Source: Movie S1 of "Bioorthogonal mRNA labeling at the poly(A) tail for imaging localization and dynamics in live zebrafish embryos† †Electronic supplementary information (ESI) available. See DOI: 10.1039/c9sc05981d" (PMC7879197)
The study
The authors attach small fluorescent dyes by click chemistry to the poly(A) tail of mRNAs made in vitro, put these mRNAs into HeLa cells or zebrafish embryos, and test whether the mRNAs can be imaged and still behave normally.

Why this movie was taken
It is the live time-lapse test of the label in the embryo. A gfp mRNA fused to the nanos 3' UTR (gfp-nos), labelled with the red dye sulforhodamine B (SRB), was injected into zebrafish embryos at the 1-cell stage. Primordial germ cells were filmed after 1 day of development. Red is the SRB signal, reporting the injected mRNA; no other marker is shown. Single panel. The printed clock runs from 0.0 to 206.5 s, 3.5 s between frames. The matching figure uses maximum intensity projections spanning 9 µm and a 5 µm scale bar; the movie's own caption does not give these, but they are probably the same.

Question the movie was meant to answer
How is the labelled mRNA signal distributed in germ cells of a living embryo, and what, if anything, happens to it over a few minutes?

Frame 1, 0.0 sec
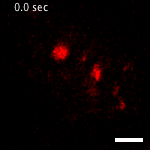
Zebrafish primordial germ cells carry germ granules: membraneless condensates of RNA and protein, including Vasa and Nanos. Earlier work counted about 30 per cell at one day, evenly small (about 1 µm² each) and arranged around the nucleus (PMC2441585). The nanos 3' UTR lets an mRNA persist in these cells, where Dead end relieves miR-430 repression, while somatic cells degrade it (PMC2759513). The injected gfp-nos mRNA borrows that 3' UTR, and SRB on its poly(A) tail makes the RNA itself visible. The experiment asks whether a tail-labelled transcript still joins these structures, and whether they move, fuse, split or exchange RNA over minutes.

At the start, the SRB label is concentrated in a few bodies of very unequal size: a rounded one about 2.5 µm across at half its brightness if the bar is 5 µm, a bright elongated one, and several smaller, dimmer foci, with only faint signal between them. The small foci fit mRNA in germ granules, with a minor pool in the cytoplasm. The large body, over 4 µm² in projection, is not typical for this stage; it could be an unusually large granule, or a lysosome or aggregate holding dye. The elongated body may be two granules touching or overlapping in projection. Without granule, nuclear or membrane markers, neither granule identity nor cell boundaries can be confirmed.

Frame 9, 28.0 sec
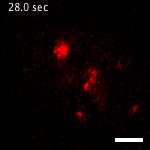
The mRNA-bearing bodies behave in two ways: the large rounded one holds its shape and brightness with only a slight drift, while the smaller ones rearrange within seconds. The compact elongated body loosens by 3.5 s into a patchy cluster whose bright parts keep changing arrangement, which favours several small granules lying close together over the two I suggested. True splitting cannot be told from granules turning or sliding apart in projection.

The outermost lower focus travels roughly 2 µm away from the cluster (if the bar is 5 µm), and a new focus appears below the cluster at 17.5 s and persists. It probably moved into the imaged depth, since it has no visible parent body. Because the bodies move in different directions, whole-embryo drift cannot explain this. In younger zebrafish germ cells, granules bound to microtubules stay near the nucleus while unbound ones flow with the cytoplasm (PMC2441585). Flow or motor transport could act here, though moving lysosomes remain possible.

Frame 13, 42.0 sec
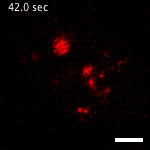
The mRNA-bearing cluster opens into separate bodies, which supports the earlier reading that several small granules were lying close together. At 35 s a small body juts from the cluster's outer edge; by 38.5 s it stands clear, and by 42 s two larger bodies and a fainter one farther out can also be told apart. Granules loosely tethered, perhaps by microtubules, would drift apart like this, but fission of a joined condensate would look the same in projection.

The focus below the cluster shifts back and forth by up to about 2 µm between frames (if the bar is 5 µm), then appears as a pair about 1 µm apart. Such reversals fit jostling or bidirectional transport better than steady travel, though two foci changing depth could mimic both the movement and the pairing. The outermost focus is gone by 31.5 s, too abruptly for RNA decay, so it probably left the imaged depth.

The large body stays round and intact, drifting only slightly, so motion in the smaller bodies is local.

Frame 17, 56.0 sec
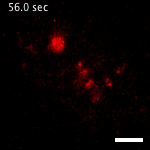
The mRNA-bearing cluster keeps reshuffling without merging into one body, so the opening I described by 42 s was not a one-way dispersal. By 45.5 s a small body lies beside a larger patchy one where a single compact body had been; by 49 s the parts crowd together again, and by 56 s they string out into a loose, dimmer chain. Zebrafish germ granules can fuse, and do so when microtubules are removed (PMC2441585). Separation after crowding therefore suggests bodies held apart by tethers or passing at different depths, perhaps moved by microtubule motors or cytoplasmic flow.

The pair below the cluster has left its place by 45.5 s, when a dimmer double focus lies about 3.3 µm away, farther from the cluster (if the bar is 5 µm). If it is the same pair, it moved at nearly 1 µm/s, within motor range, but another body may have entered the imaged depth. By 49 s it is gone too, and by 56 s a new pair lies beside the cluster. The large body remains bright and round and drifts just under 1 µm, so general bleaching does not explain the cluster's dimming. RNA spreading out or leaving focus is likelier than decay within seconds.

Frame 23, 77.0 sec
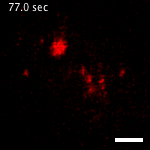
The chain of mRNA-bearing bodies now holds together rather than reshuffling: three bodies keep their order through 77 s, with neighbours 1.5–2.4 µm apart (if the bar is 5 µm), while the dim lower end fades. At that spacing they are not touching, so their failure to merge says little about whether they are fluid or gel-like. Steady neighbours over 20 s fit granules anchored to a common support, perhaps the microtubule cage known around the germ-cell nucleus (PMC2441585), but no marker shows it here.

The chain, the large body and an outer focus beyond the pair all shift roughly 0.7–1.7 µm in a similar direction, so part of this motion is probably the cell or embryo moving. The pair that appeared at 56 s is the exception: it edges about 1 µm toward the chain, at roughly 0.05 µm/s, too slow for an uninterrupted dynein run and closer to constrained drift or flow. It looks single at 59.5 s and double again by 77 s, so no lasting fusion is shown.

On the large body's other side, a faint focus sharpens by 59.5 s and persists, probably by entering focus. The large body stays bright and round.

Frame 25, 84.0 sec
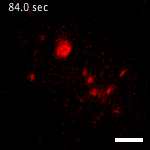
The germ cell's mRNA-bearing bodies are again being carried at different rates. If the bar is 5 µm, the far-side focus moves about 1.3 µm toward the chain, mostly by 80.5 s, and the large body follows by about 0.9 µm, mostly afterwards. The chain shifts only 0.3–0.7 µm and the outermost focus barely moves, so whole-embryo drift alone cannot explain this. Cytoplasmic flow, cell-shape change or rotation is likelier; the bodies could also lie in different cells.

The pair beside the chain swings from end-to-end to side-by-side by 80.5 s, then only one clear focus remains, 1–2 µm from where the pair began. That is several times faster than its earlier average, so my slow-drift reading no longer excludes brief motor-driven steps. Fusion is not shown, since its partner may have left focus. The chain keeps its order as its lower gap widens slightly, which fits flexible tethering. A faint focus below it at 84 s could be a new arrival in depth.

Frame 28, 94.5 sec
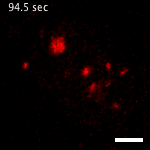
At least one mRNA-bearing body is now probably being carried actively. The focus beside the chain moves away from the chain's lower end in the same general direction for two successive intervals, covering about 1.7 µm and then 2.4 µm (if the bar is 5 µm). That is 0.5–0.7 µm/s, within the range of microtubule motors, and most of it remains after allowing for the large body's drift of about 1.2 µm. Directed cytoplasmic flow is a real alternative, since granules free of microtubules stream with the cytoplasm in younger germ cells (PMC2441585). Faint signal left on its path could be shed RNA or a second granule, so splitting is not shown; nor is it certain that the final focus is the same body.

The far-side focus jumps about 3 µm by 87.5 s, near 0.9 µm/s, then partly reverses, which fits bidirectional transport or a tether's recoil.

The chain's upper two bodies close from about 1.6 to 1.0 µm while swinging around each other, and by 94.5 s form one compact, brighter body. This is the best candidate for fusion so far, but overlap in depth would look the same until they stay or separate.

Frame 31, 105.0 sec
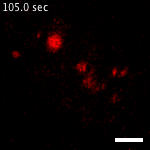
Part of the germ cell's mRNA pattern drifts together, with individual movements on top of it. The large body and both remaining chain bodies shift about 0.9–1.4 µm in roughly the same direction (if the bar is 5 µm), but a neighbour beyond the chain moves by no more than about 0.1 µm overall. This is therefore not drift of the whole embryo; movement or rotation of part of a cell, or bodies in different cells, would fit. The dim lowest focus swings about 1.5 µm toward the chain's side by 101.5 s and about as far back in one interval. The far-side focus first stalls, then covers about 1 µm and 1.7 µm in successive intervals, outrunning the rest at up to 0.5 µm/s. This run-and-pause behaviour supports intermittent motor transport, though local flow remains possible.

Beyond the chain, one small focus moves against the drift toward the nearly stationary neighbour, narrowing their gap from about 3 to 1.6 µm without contact.

The compact body I called the best fusion candidate becomes angular and patchy by 98–101.5 s, then broad and dimmer. It neither stays compact nor clearly separates, so fusion is now less convincing; clustered granules reorienting or leaving focus fit better. The chain's lower body also becomes diffuse, while the large body stays intact.

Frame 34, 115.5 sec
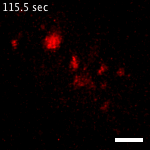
Two of the mRNA-bearing bodies beyond the chain meet in projection without lasting fusion. They were 1.6 µm apart (if the bar is 5 µm), appear as one bright elongated body at 108.5 s, then separate to about 2.5 and 3.3 µm. The inner one travels about 2.4 µm toward the chain in one interval, near 0.7 µm/s, while its neighbour moves little, which again favours motor transport. They may have touched and been pulled apart or passed at different depths; RNA exchange cannot be judged.

The former fusion candidate tightens into a bright rod that does not round up, so aligned granules still fit better. The chain's lower body spreads into a dimmer patch.

The far-side focus turns along a new path, moving about 2 µm while staying about 7 µm from the large body; its brief doubling at 112 s need not be splitting, since motion during a z-stack could record it twice. The lowest focus slides about 2.2 µm sideways, keeping nearly the same distance from the large body, which barely moves. A turn of the cell by several degrees could produce much of this motion, but it leaves about 1 µm or more unexplained for the lowest focus, the inner focus and its neighbour. Rotation may contribute, yet some bodies also move on their own.

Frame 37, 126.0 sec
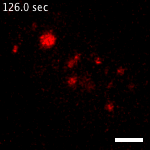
The germ cell keeps its mRNA in separate bodies even where they crowd together, and the rod I once took as a fusion candidate now argues against fusion. It tilts by 122.5 s, and by 126 s it shows two foci about 1.5 µm apart (if the bar is 5 µm), joined by faint signal, close to their spacing before they met. Granules held side by side without mixing would reopen like this, though fission would look similar.

The chain's diffuse lower patch yields a compact focus by 122.5 s, leaving a dim haze beside it. RNA could be condensing, but a granule entering focus or emerging from overlap is likelier within seconds. A faint bridge toward the rod is lost by 126 s, so RNA transfer is not shown.

The inner focus beyond the chain moves about 1 µm back toward its nearly stationary neighbour, then reverses by 1.4 µm at about 0.4 µm/s, and turns again. This fits bidirectional motor transport, although turbulent local flow could also do it. The lowest focus also reverses, so its drift was not steady.

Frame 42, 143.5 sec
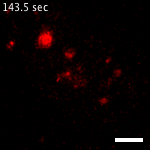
The germ cell's mRNA-bearing bodies still move independently, and the inner focus beyond the chain gives another run-and-pause. It leaves its line by about 2.4 µm (if the bar is 5 µm; near 0.7 µm/s), turns, covers roughly 1.4 and then 2 µm, and from 136.5 s lingers 2–3 µm from its slow neighbour. Runs, turns and a pause in one body suggest a motor engaging, switching and stalling, though local flow remains possible.

The upper chain pair is clearly two at 129.5 s, 1.6 µm apart, then appears as one compact body from 133 s onward. Ten seconds of unity reopens the fusion question, but this pair has reopened before, and it becomes broad and uneven by 143.5 s, so overlap or reversible contact remains likelier.

The chain's lower body fades into haze by 140 s, then a small focus and a short streak appear at 143.5 s. Such quick recovery fits granules changing depth better than RNA dissolving and recondensing. The large body remains round and bright.

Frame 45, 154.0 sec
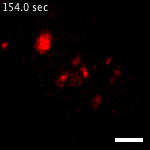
The upper chain pair gives up its unity again: it stretches into an oblique, patchy streak at 147 s, and by 150.5 s a smaller, dimmer upper body and a bright new body lie about 2.8 µm apart (if the bar is 5 µm). Lasting fusion now looks unlikely, though the new body could equally have entered from depth or grown out of a faint focus nearby, so fission is not shown.

The chain's lower body stays compact and bright from 147 s. Faint haze persists between the three bodies, fitting cytoplasmic mRNA or granules out of focus.

The inner focus beyond the chain barely moves, extending its pause to about 17 s while the far-side focus jumps 1.3 µm, stalls, then runs about 1.8 µm outward at 0.5 µm/s. One anchored and one moving body suit local tethering with intermittent motor transport better than bulk flow. The large body drifts about 0.8 µm and becomes slightly oval by 154 s, while its total signal rises by about 15%. Deformation alone would not add signal, so an overlapping neighbour or a change in depth is likelier.

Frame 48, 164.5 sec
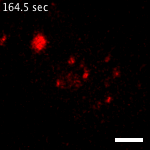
The germ cell's mRNA-bearing bodies show one clear parting. By 157.5 s the elongated lowest body resolves into a bright focus and a dim one about 1.8–2.2 µm apart (if the bar is 5 µm), and they stay apart through 164.5 s. A recording artefact from motion would not last three intervals. A motor pulling one granule off another, or splitting one, would look like this, as would two overlapping granules separating.

The upper chain pair widens from 2.6 to about 4.4 µm by 157.5 s, then narrows to 3.6 µm as the bright member returns, so lasting fusion looks still less likely.

The lower chain body dims by 161 s, then a smaller focus sits lower. Haze several micrometres wide persists between these bodies, making flicker unlikely. It could be cytoplasmic mRNA or small granules, perhaps near a nuclear surface, though no nuclear marker confirms that.

The inner focus remains paused, now about 28 s, supporting local tethering. The large body stays intact.

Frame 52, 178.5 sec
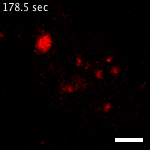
The germ cell now moves one mRNA-bearing body along a curve. The chain's lower body travels around the edge of the haze in steps of about 0.7–1.1 µm (if the bar is 5 µm), roughly 0.2–0.3 µm/s, then turns inward and becomes dim and patchy by 178.5 s. A granule sliding over a rounded surface, perhaps the nuclear envelope where many germ granules sit, would trace such an arc, as would local rotation; no nuclear marker tests this. The dimming could mean loss of focus or RNA spreading into the haze.

The haze, upper chain body and large body all shift roughly 1 µm the same way, probably shared drift. The bright chain body outruns them, covering 2.3 µm, about half in the final interval.

The inner focus stays paused, now about 42 s, as its gap to its neighbour narrows from 3.1 to 2.3 µm without contact. The lowest body jumps 1.3 µm, then settles; its dim partner fades, so their lasting separation cannot be followed.

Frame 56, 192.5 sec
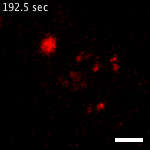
The germ cell's roving chain body now crosses the haze instead of following its edge. It sharpens to a compact focus by 182 s, covers about 2.7 µm in uneven steps (if the bar is 5 µm), then becomes dim and diffuse by 192.5 s. A granule passing over a nucleus would project this way, but so would one crossing open cytoplasm, so my nuclear-surface reading gains little. Its recovery at 182 s argues against the earlier dimming being RNA dissolving.

The long-paused inner focus and its neighbour creep together, from 2.2 to 1.4 µm at about 0.06 µm/s, nearly touching yet still two. Constrained drift or a shared tether fits better than a motor run. The lowest body again has a dim partner about 2 µm away, close to the earlier spacing, so it may be the same companion returning to focus.

The upper chain body gains a faint tail, then a separate patch; shedding is not shown. The large body drifts 0.9 µm, intact.

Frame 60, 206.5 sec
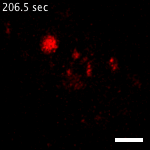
The germ cell's mRNA-bearing bodies end the movie still separate and mobile, but the smaller ones and their haze hold less signal than at the start. The inner focus and its neighbour look like one elongated body at 203 s, but by 206.5 s they are again two, about 1.2 µm apart (if the bar is 5 µm) with faint signal between them. True contact is not shown at such gaps, and RNA moves rapidly inside zebrafish germ granules (PMC13260924), so tethering or depth overlap explains the lack of merging more simply than a gel.

The bright chain body shifts about 1.4 µm by 196 s, then lengthens into a beaded rod that turns; it may be several granules aligned along a track, or one being stretched. The roving body sharpens at 199.5 s, blurs, and sharpens again at the haze's edge, which favours depth changes over RNA dissolving. The lowest pair fades within 7 s, too fast for decay, so it probably left focus.

The large body keeps its size and signal throughout, while signal around the smaller bodies has fallen gradually by about 40%, in foci and haze alike. Uniform bleaching would have dimmed both, so bodies leaving the imaged depth, RNA or dye loss, or uneven bleaching is likelier. Proven fusion, fission or RNA exchange is absent, and granule identity remains untested here.

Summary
In zebrafish germ cells, the nanos 3' UTR is known to protect an mRNA from the decay it meets in somatic cells (PMC2759513) and to favour its enrichment in germ granules. Here, the SRB-labelled gfp-nos mRNA signal stays in discrete bodies of very unequal size for 206.5 s. One large body, about 2.5 µm across at half its brightness if the bar is 5 µm, drifts but keeps its signal and stays essentially round. Signal in and around the smaller bodies falls gradually by about 40%. These bodies rearrange within seconds: an elongated cluster opens by 42 s and becomes a chain by 56–77 s. From 84 s, several foci run, turn and pause, with single steps of about 0.5–0.9 µm/s. Motor transport is plausible, but cytoplasmic flow and some rotation of the cell could contribute. One focus then stays nearly still from 136.5 to 178.5 s. Bodies seem to meet at 108.5, 133 and 203 s, but each time two are seen again later, so lasting fusion is not shown. Dim haze among the smaller bodies may be cytoplasmic mRNA or granules out of focus.

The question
The movie answers this partly. The distribution is clear: the labelled mRNA signal is punctate, with one dominant body, several small ones and weak signal between them (0, 77, 115.5, 154 and 206.5 s). The bodies change position over minutes, and the smaller ones move at least partly independently (84–94.5 and 143.5–154 s). The large body's steady size and signal argue against strong uniform bleaching, although its centre is near the display ceiling. The loss elsewhere could be bodies leaving the imaged depth, loss of RNA or dye, or uneven bleaching. The movie does not prove fusion, fission, RNA exchange or translation, because bodies overlap in depth and leave the imaged volume. With no granule, nuclear or membrane marker, it also cannot show that these are germ granules, that they share one cell, or that the dye is still on intact mRNA.

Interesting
1. Apparent meetings without lasting fusion (105–115.5, 133–150.5 and 203–206.5 s). Zebrafish granules fuse when microtubules are removed (PMC2441585), and RNA moves rapidly inside them (PMC13260924), so tethers or different depths are simpler explanations than a gel. Confidence: low to moderate. Test: fast volumetric imaging with a Vasa or Tdrd7 reporter, plus two mRNA colours to detect mixing.

2. Run-and-pause motion next to nearly stationary neighbours (87.5–94.5 and 112–178.5 s). In younger germ cells, microtubule-bound granules stay put while unbound ones flow with the cytoplasm (PMC2441585), so anchoring plus flow could explain this as well as motors. Confidence: moderate for independent motion, low for motors. Test: image microtubules and membrane together, then apply nocodazole or inhibit dynein acutely, tracking in 3D relative to the nucleus.

3. One large, stable body beside small, changeable ones. At this stage about 30 evenly small granules, near 1 µm² each, are expected (PMC2441585); this body covers over 4 µm² and keeps its signal while the rest fades. It could be an unusually large storage granule, or a lysosome or aggregate holding dye. Confidence: high for the contrast, low for its cause. Test: granule and lysosome markers, in situ hybridization against gfp to check for intact RNA, SRB photobleaching recovery, and a labelled control mRNA lacking the nanos 3' UTR.

